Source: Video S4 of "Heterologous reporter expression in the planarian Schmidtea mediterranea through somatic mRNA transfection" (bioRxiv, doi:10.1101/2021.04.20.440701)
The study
The authors deliver synthetic mRNA encoding nanoluciferase (Nluc), a light-producing enzyme, to cells and live animals of the asexual planarian Schmidtea mediterranea, and measure luminescence, because planarian tissue is strongly autofluorescent.

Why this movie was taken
To follow a live animal soon after injection. RPL15-sNluc2 mRNA (planarian codon-optimised Nluc with RPL15 untranslated regions) mixed with Trans-IT reagent was injected along the tail midline. After a rest (15 min in the methods, 30 min in the legend), undiluted substrate (fluorofurimazine) was injected into the gut and the animal immobilised in anaesthetic agarose. Greyscale shows collected light: Nluc acting on substrate, plus ambient light and camera noise. 10× air objective, EMCCD camera; methods give 30 s exposures, 2 frames per min. Printed clock (hours:minutes) 00:00 to 01:23; scale bar 200 µm. Two animals were quantified; whether the file shows one or both is unclear.

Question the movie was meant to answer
Does luminescence in the live animal change during imaging after injection, and if so when and where?

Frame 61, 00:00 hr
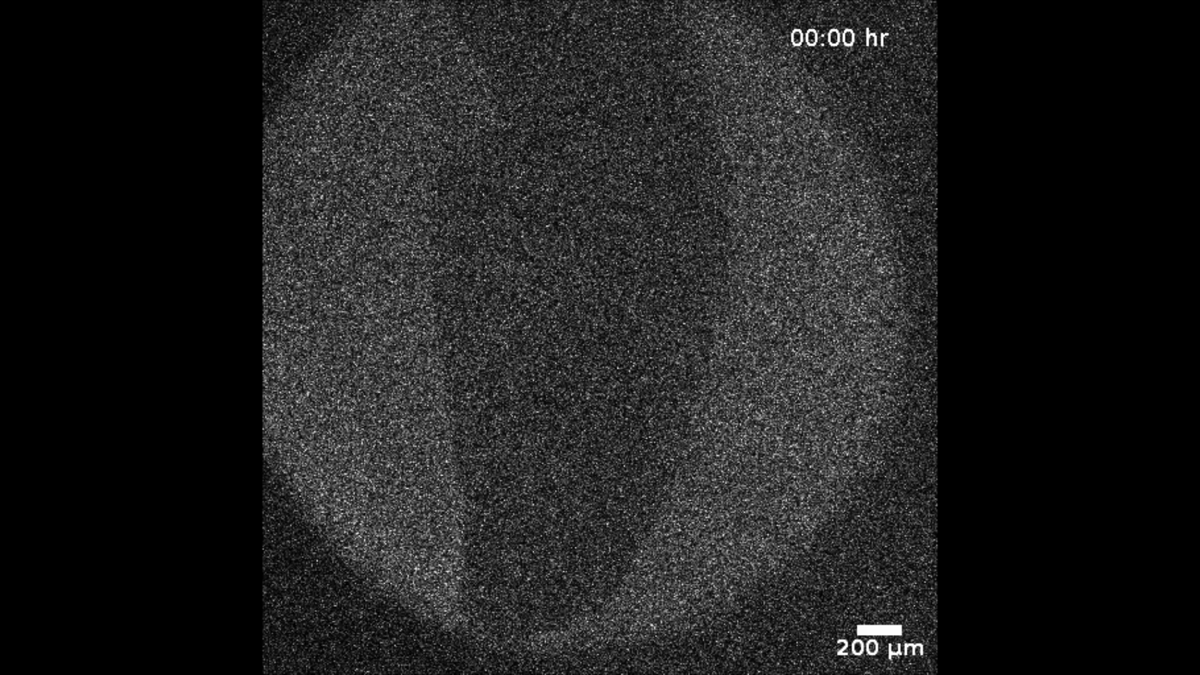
The animal is a living planarian, whose solid body packs muscle, nerve, stem cells (neoblasts) and other mesenchymal cells around a branched gut, with two posterior gut branches running down either side of the tail midline. The injected Nluc mRNA has to enter cells, probably by endocytosis of the Trans-IT complexes, and escape into the cytoplasm, where ribosomes can translate it without any nuclear step. Fluorofurimazine must meanwhile spread from the gut into those cells, where Nluc oxidises it using oxygen and emits light without needing ATP. Light therefore reports active enzyme meeting substrate, and the experiment asks when and where that happens.

At clock zero, already some 15–30 minutes or more after mRNA injection, the body shows no distinct luminescent focus. It appears as a tapering silhouette, darker than the surrounding disc, probably because pigmented, dense tissue blocks ambient light; slow substrate oxidation outside the animal could add to that background. The tissue centre looks marginally lighter than its flanks, but this is too close to camera noise to call expression. Nluc may be absent, still too scarce, or not yet supplied with substrate. The narrow end could be the tail, but no eyes or pharynx are visible to confirm it.

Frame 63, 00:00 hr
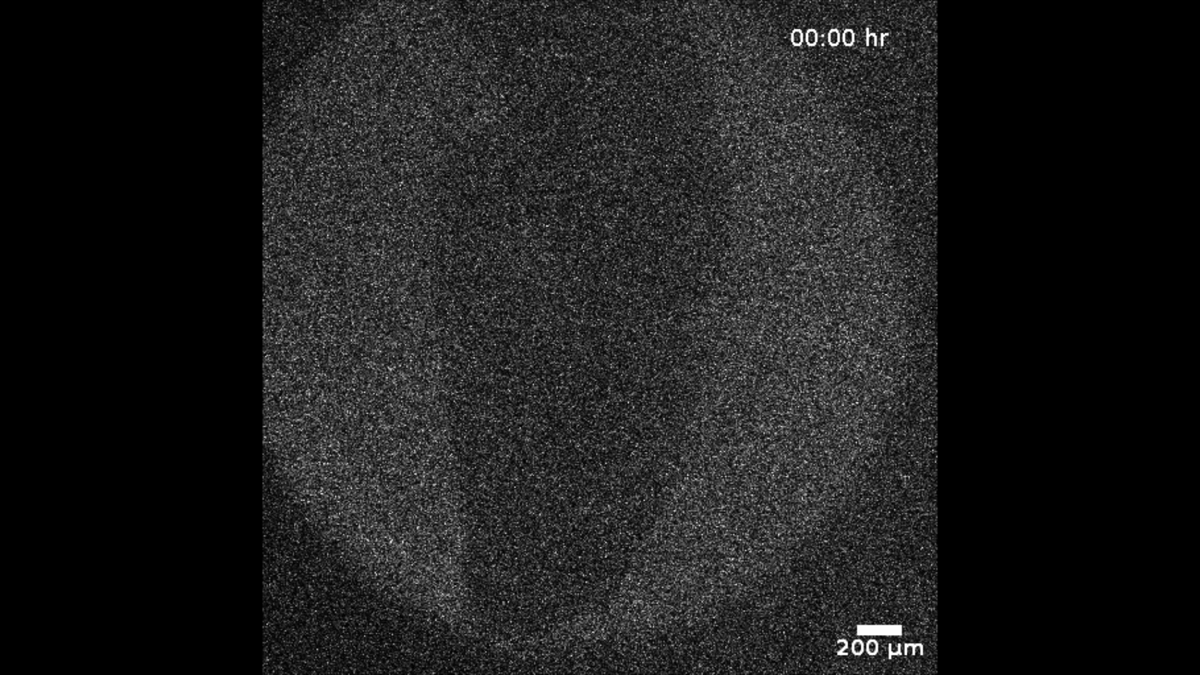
The planarian's tissue still gives no distinct luminescence in this next exposure, which the clock places within the same minute. No spot or band along the body rises above camera noise. The faint paleness noted in the tissue centre has not strengthened, so it still cannot be called Nluc expression.

The surroundings look slightly dimmer and the body's flanks stand out a little less. With only two exposures this could be flicker or a drop in ambient light, and it says nothing about enzyme in the cells. The body outline has stayed essentially in place, as expected of an anaesthetised animal held in agarose.

Half a minute or so is short compared with the steps that limit the signal. Escape of mRNA from endosomes, accumulation and folding of enough Nluc, and spread of substrate out of the gut probably each take minutes or longer, so an unchanged animal cannot show which one is limiting.

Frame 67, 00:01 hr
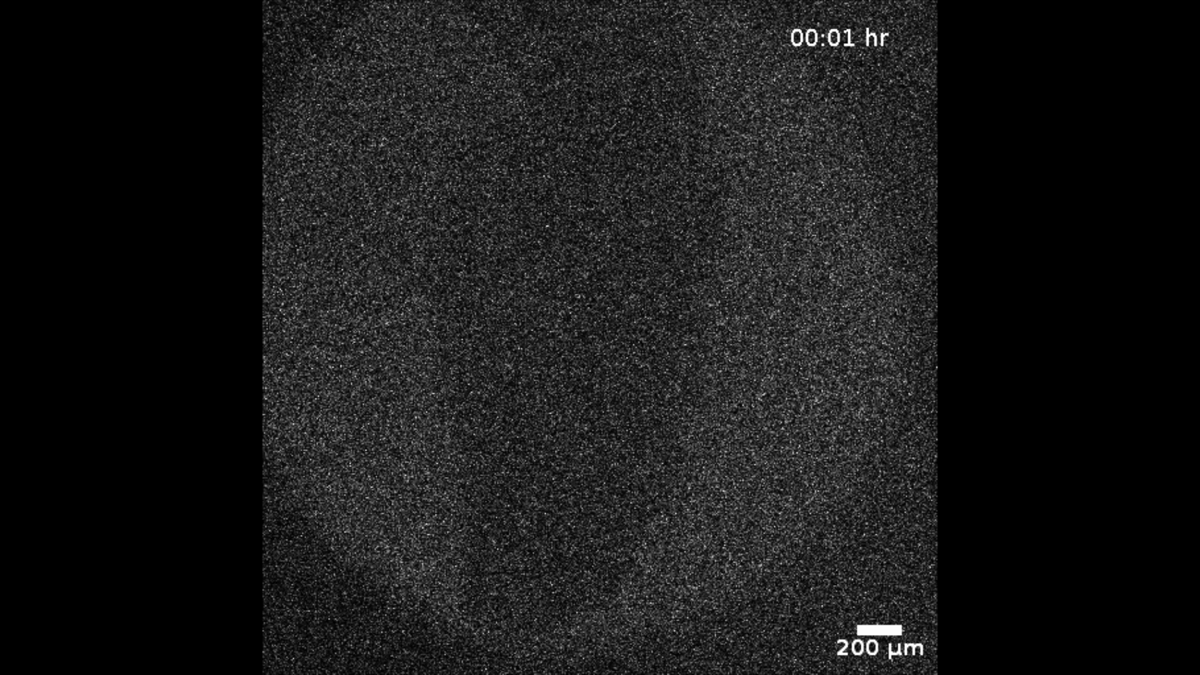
The planarian's tissue still shows no Nluc luminescence about a minute into imaging, with no focus or band rising above noise along the midline or flanks. The tissue is itself getting dimmer, by roughly a sixth to a fifth since clock zero, and the body stands out less because the surrounding disc is fading faster, by about a quarter. The lower contrast is therefore not evidence of light production in the cells.

That fading has now continued in the same direction over successive exposures, which makes the random flicker I suggested earlier less likely than a steady decline. A guess is afterglow in the dish or agarose dying away after exposure to room light; leaked substrate oxidising more slowly as it runs down is also possible. Neither would need enzyme made by the animal.

For the mRNA, the result remains a baseline: any translation so far yields too little active, substrate-supplied Nluc to detect through the tissue. A later signal should be judged against this falling background.

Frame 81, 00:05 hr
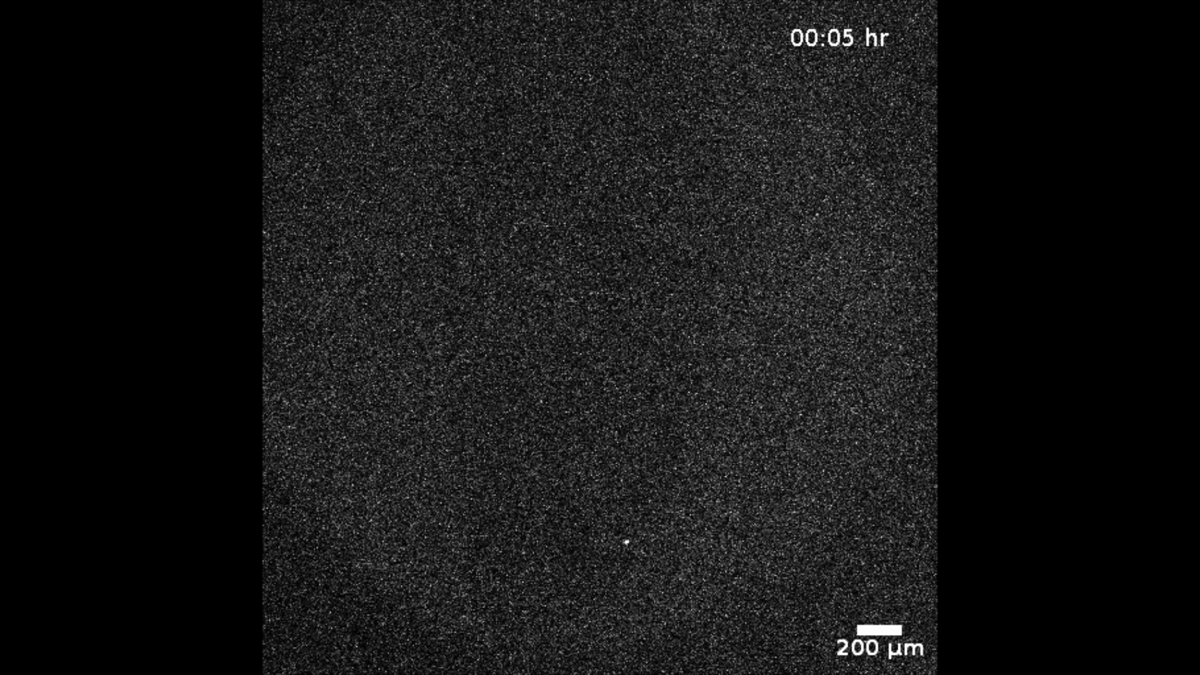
The planarian's cells still produce no sustained Nluc luminescence by five minutes. The body has nearly merged with its surroundings because the background kept falling over these exposures, while the tissue itself did not brighten into any band or patch. A steady decline over minutes fits the dying afterglow guessed at earlier, though leaked substrate running down would look similar.

A sharp point now sits near the margin of the body's narrow end, but it is probably not a translating cell. It was absent just before, and a similar point appeared about a minute or less earlier, far away toward the other end of the body, and did not persist. Nluc accumulating in a cell should glow over successive exposures, and tissue scattering should blur it. Isolated, single-exposure points fit cosmic-ray hits on the camera better. Only persistence at the same site would favour expression, so uptake, translation or substrate supply still limits the signal.

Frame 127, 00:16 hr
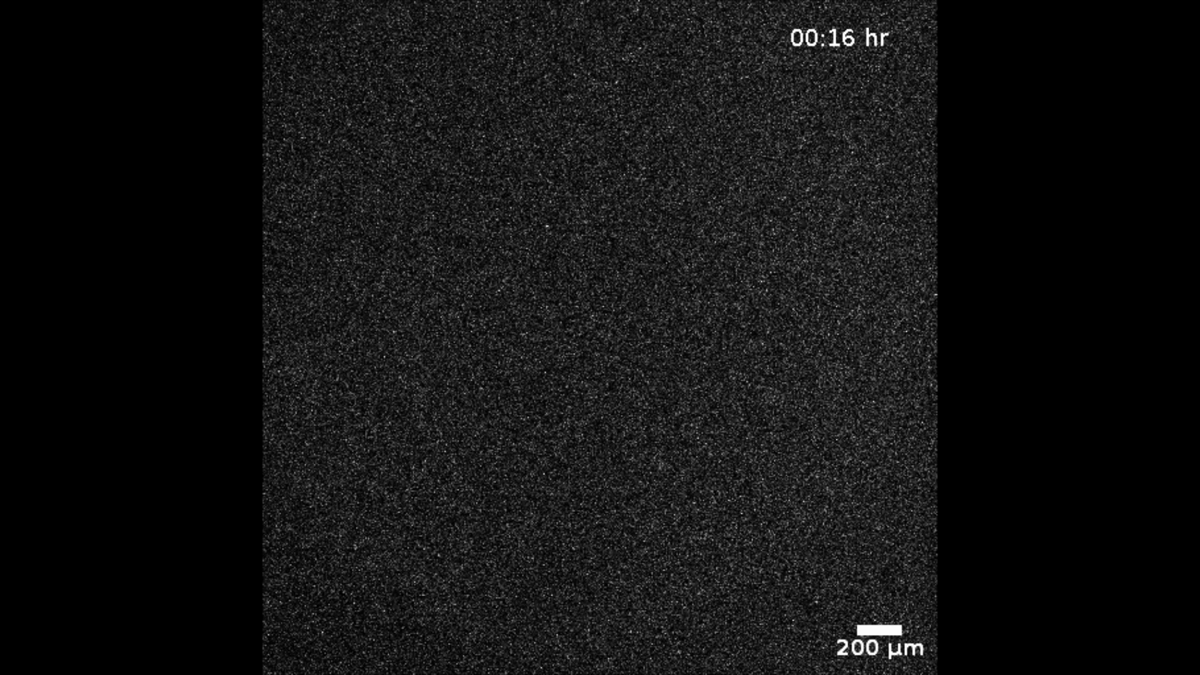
The planarian's cells still give no detectable Nluc luminescence by 16 minutes, at least half an hour after mRNA injection if the shorter rest was used. No focus, band or gut-branch pattern appears across this interval. The point near the narrow end lasted a single exposure and did not return, which supports a camera hit rather than a translating cell.

The background falls in two ways. It sinks gently until about 16 minutes, as a decaying afterglow would. Then, in the latest exposure, the whole field drops abruptly, and mid-body tissue loses more than its surroundings do. So sudden a change fits stray light that was being scattered by the body and has been cut off, rather than substrate running down. The body outline is now hard to see in any one exposure, but the narrow end can still be made out as a faintly darker area in its original place when exposures are pooled, so the animal has not moved noticeably.

The gut should hold undiluted fluorofurimazine, yet it does not glow. If the substrate was delivered, its spontaneous oxidation there is below detection, so a later local rise would be easier to attribute to Nluc. Endosomal escape, enzyme accumulation or substrate spread could each still be limiting.

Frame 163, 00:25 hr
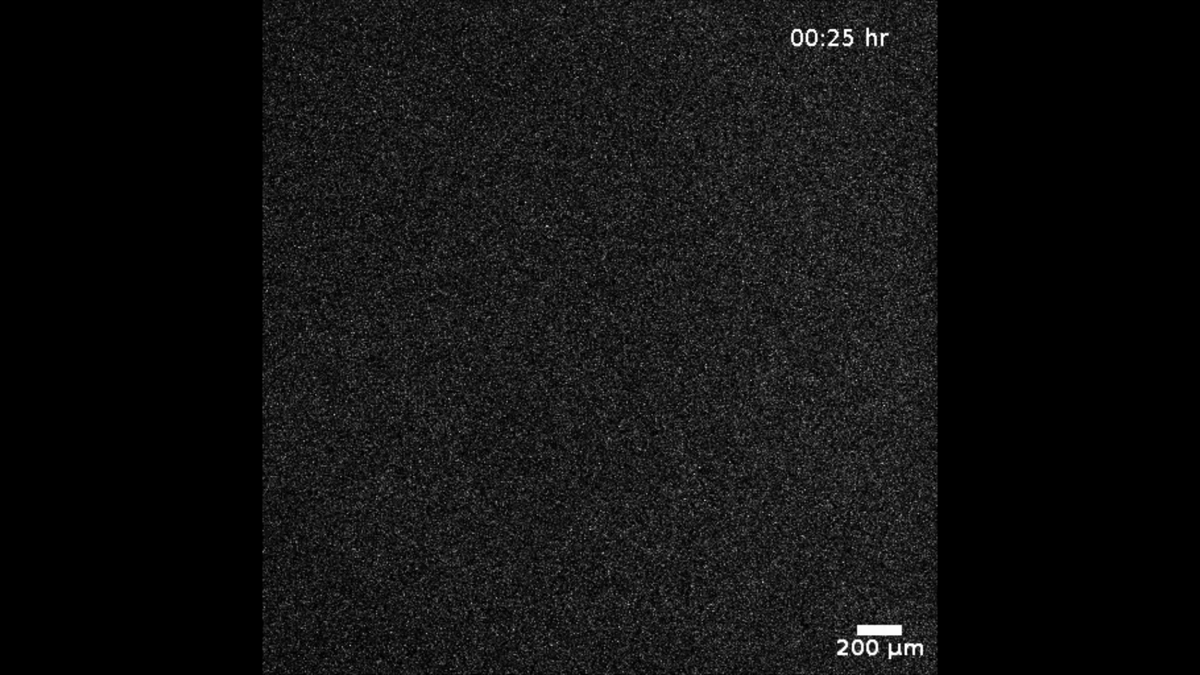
The planarian's cells still show no detectable Nluc luminescence at 25 minutes, roughly 40 minutes or more after mRNA injection even with the shorter rest. No patch or band emerges within the body. The abrupt drop that began at 16 minutes is complete by 17, and tissue and surroundings then change very little for eight minutes. A stray-light source switched off just then explains this better than a chemical glow dying away. The narrow end remains faintly darker than its surroundings in the same place when exposures are pooled, so the animal is still held.

A sharp point flashed at about 19 minutes, and a cluster of short streaks at about 21; each was gone by the next exposure. Enzyme made in a cell should not vanish so quickly, so camera hits remain the better explanation. A much fainter speck does stay at one site, but it covers only a few camera elements and does not grow, which suggests a hot pixel rather than a translating cell; persistence alone, the test I set earlier, is therefore not enough.

Cells may already be translating below the detection limit, because dim light is scattered and absorbed by tissue. Slow mRNA release or poor substrate access remains equally possible.

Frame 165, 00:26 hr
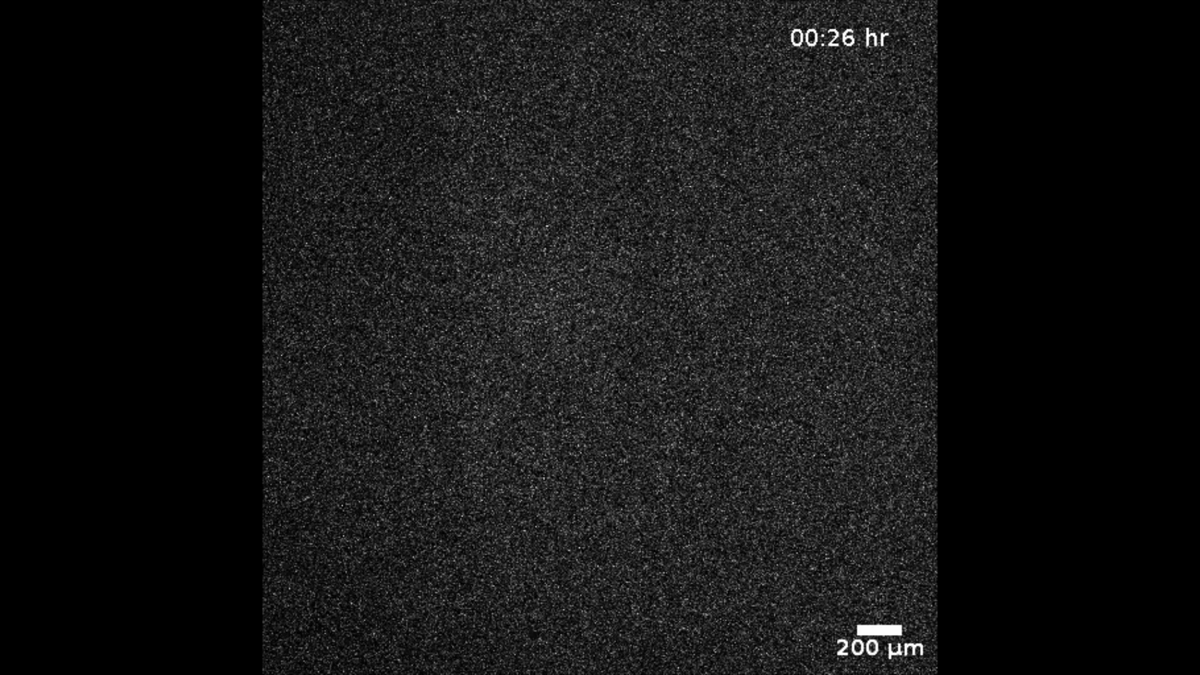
The planarian's body suddenly looks brighter, but scattered stray light explains this better than Nluc. Within one exposure the whole field lifts. Tissue near the narrow end gains nearly twice as much as the surroundings, and a broad patch in the middle of the body, several hundred micrometres across, gains about three times as much. The body outline begins to show again, this time as tissue paler than the medium on at least one flank. That is what dense tissue would do if outside light fell on it, and mid-body tissue was also the part that lost most when the field dropped at 16 minutes.

Translation is unlikely to switch on across the tissue within about half a minute, and it would not brighten the medium far from the animal. A pulse of substrate reaching enzyme-containing cells could be quick, but should not lift the surroundings either, apart from a little scatter. The patch is brightest where the tissue may simply be least pigmented, perhaps over the pale pharynx, though that organ is not resolved.

The patch has no gut-branch or midline-band pattern, and the hot pixel within this area does not change. Light made by cells should persist after the surroundings return to their earlier level.

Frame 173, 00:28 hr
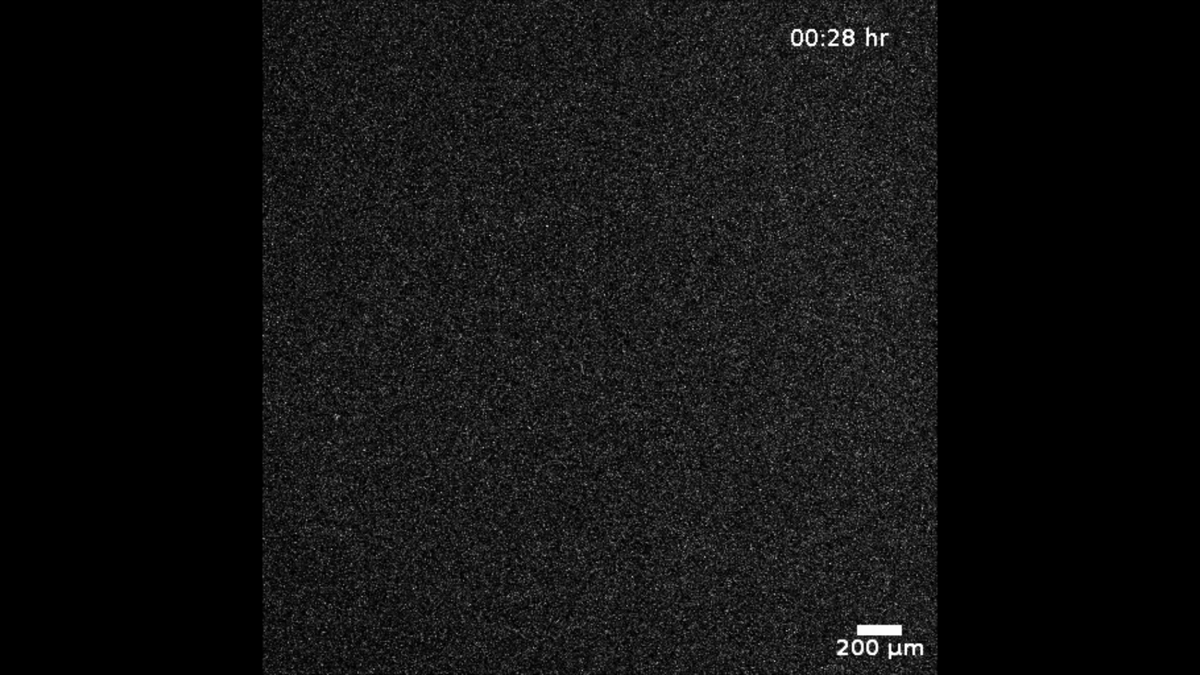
The planarian's tissue returns to its earlier dimness, so the glow over the body was not Nluc expression. It lasted four exposures, from 26 to about 27.5 minutes, creeping up a little in mid-body, lower body and surroundings alike. By 28 minutes all of them had fallen together, within one exposure, to the levels they had at 25 minutes. While it lasted, the body showed in its original place with both flanks outlined, so the animal has hardly moved.

Nluc is a stable enzyme in other systems, and the gut was given undiluted substrate, so light from translating cells should fade gradually and leave a remainder. None is left at the patch. A leak of ambient light that came on and went off, scattered most by mid-body tissue, accounts for the abrupt start, the abrupt end and the brightened surroundings. A short pulse of substrate reaching a little enzyme would explain none of these well.

Expression thus remains undetected, roughly 45 minutes or more after mRNA injection, and uptake, translation or substrate access could still be limiting. A convincing signal must outlast several exposures and rise without the background.

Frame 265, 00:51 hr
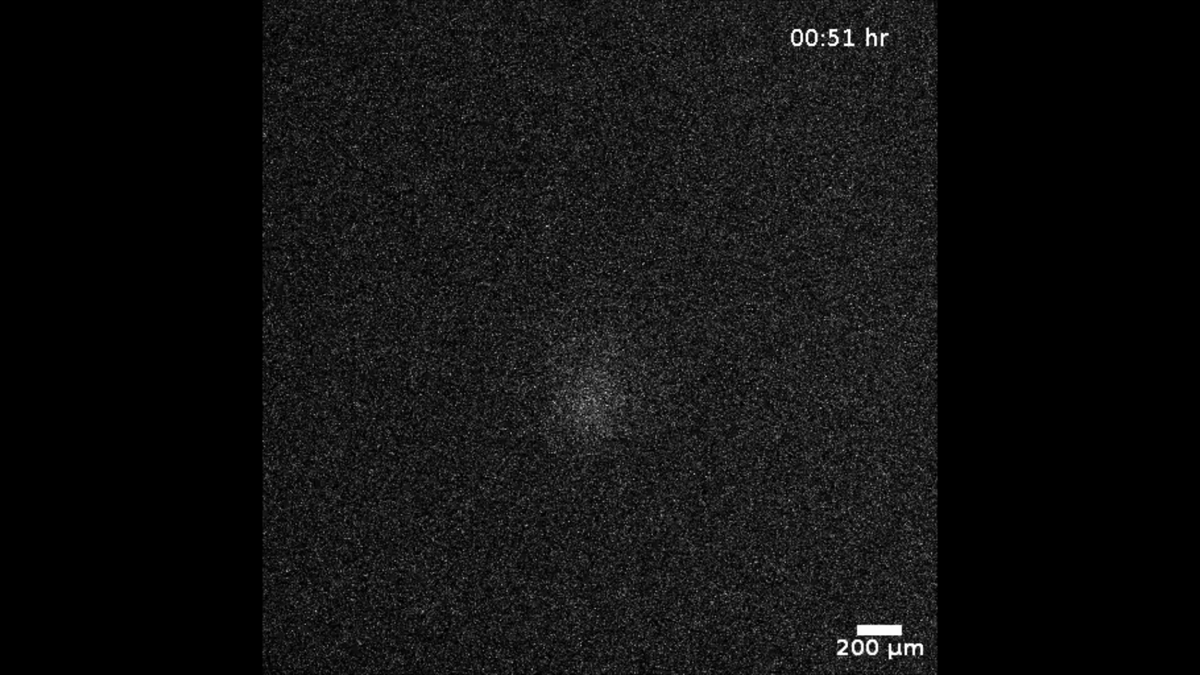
The planarian's tissue now gives a sustained, localised glow, the first signal here that convincingly fits Nluc expression. It becomes just detectable at about 35-36 minutes, is clear by 39, and is brighter and broader by 51, when its diffuse core spans roughly 300 µm at half its height. Unlike the 26-minute glow, it strengthens over many exposures while the surroundings stay flat, passing the test I set, and it lies almost half a millimetre nearer the narrow end than that patch did.

The gradual rise suggests that cells are accumulating Nluc as mRNA escapes endosomes and is translated, about 50 minutes or more after injection. Substrate slowly reaching enzyme already made would look similar. Spontaneous oxidation of fluorofurimazine is less likely, because the gut should have held it from the start without glowing, but this movie has no mRNA-free control.

If the animal has not moved since its outline last showed at 26-27 minutes, the focus sits on the body midline, a little over 1 mm from the narrow end. That is where light from a midline injection between the two posterior gut branches would be expected if the narrow end is the tail, which remains a guess. In other planarian work, transfection reagent kept injected DNA concentrated at such a site [PMC13563047], so one focus fits local uptake. Tissue scattering hides individual cells. The centre shifts about 100 µm toward the narrow end before 45 minutes, probably from small body movement or uneven growth of the source.

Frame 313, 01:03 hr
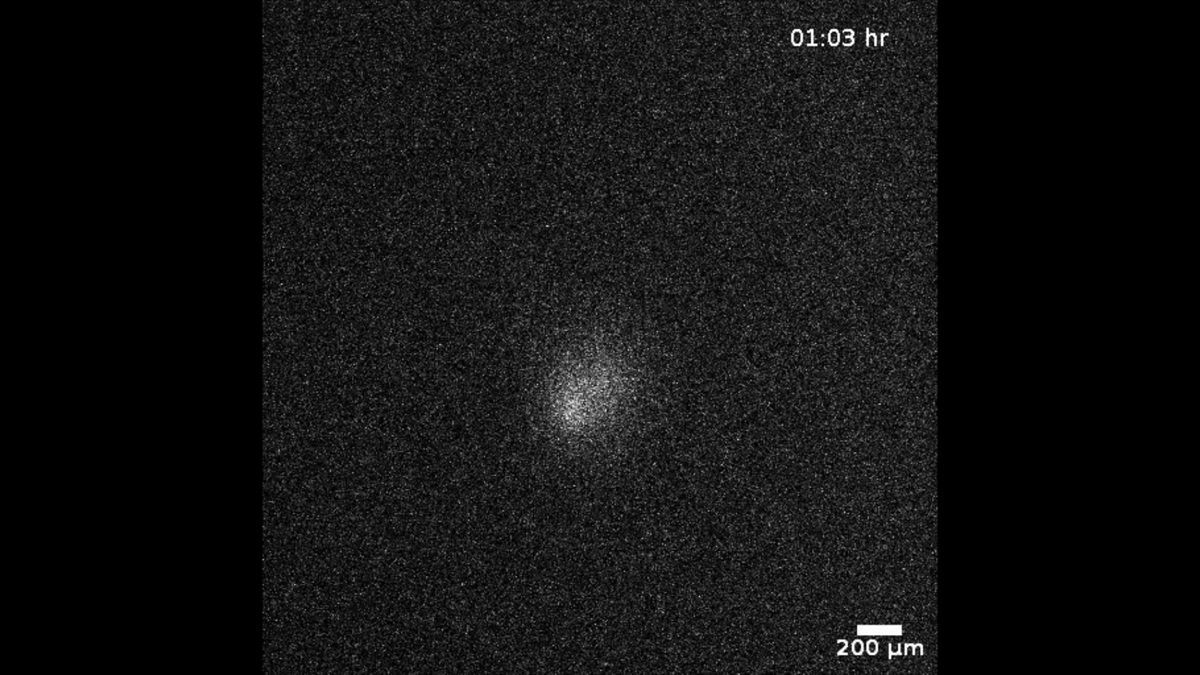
The planarian's cells keep gaining luminescent output, as expected if Nluc made from the injected mRNA is still accumulating faster than it is lost. The glow stays at the same site while the surroundings remain flat. Its summed light rises by nearly half from 51 to 57 minutes, then roughly three times as fast to 63, ending about two and a half times brighter than at 51. That is roughly 1 h 20 min or more after mRNA injection.

Because Nluc is stable in other systems, steady translation alone could keep the light rising, but only at a steady pace. The steepening suggests something more, such as more mRNA escaping endosomes, more cells starting to translate, or more substrate reaching them; light alone cannot tell these apart.

From about 59 minutes the glow is lopsided, with a brighter core some 150–200 µm across on one side of a wider halo. Cells there may have taken up more mRNA, or lie shallower or better supplied with substrate. Light scattered by tissue probably makes much of the halo, so its growth need not mean that expression is spreading to new cells. The sharp point near the glow at 61 minutes is gone by 63, so it is probably another camera hit.

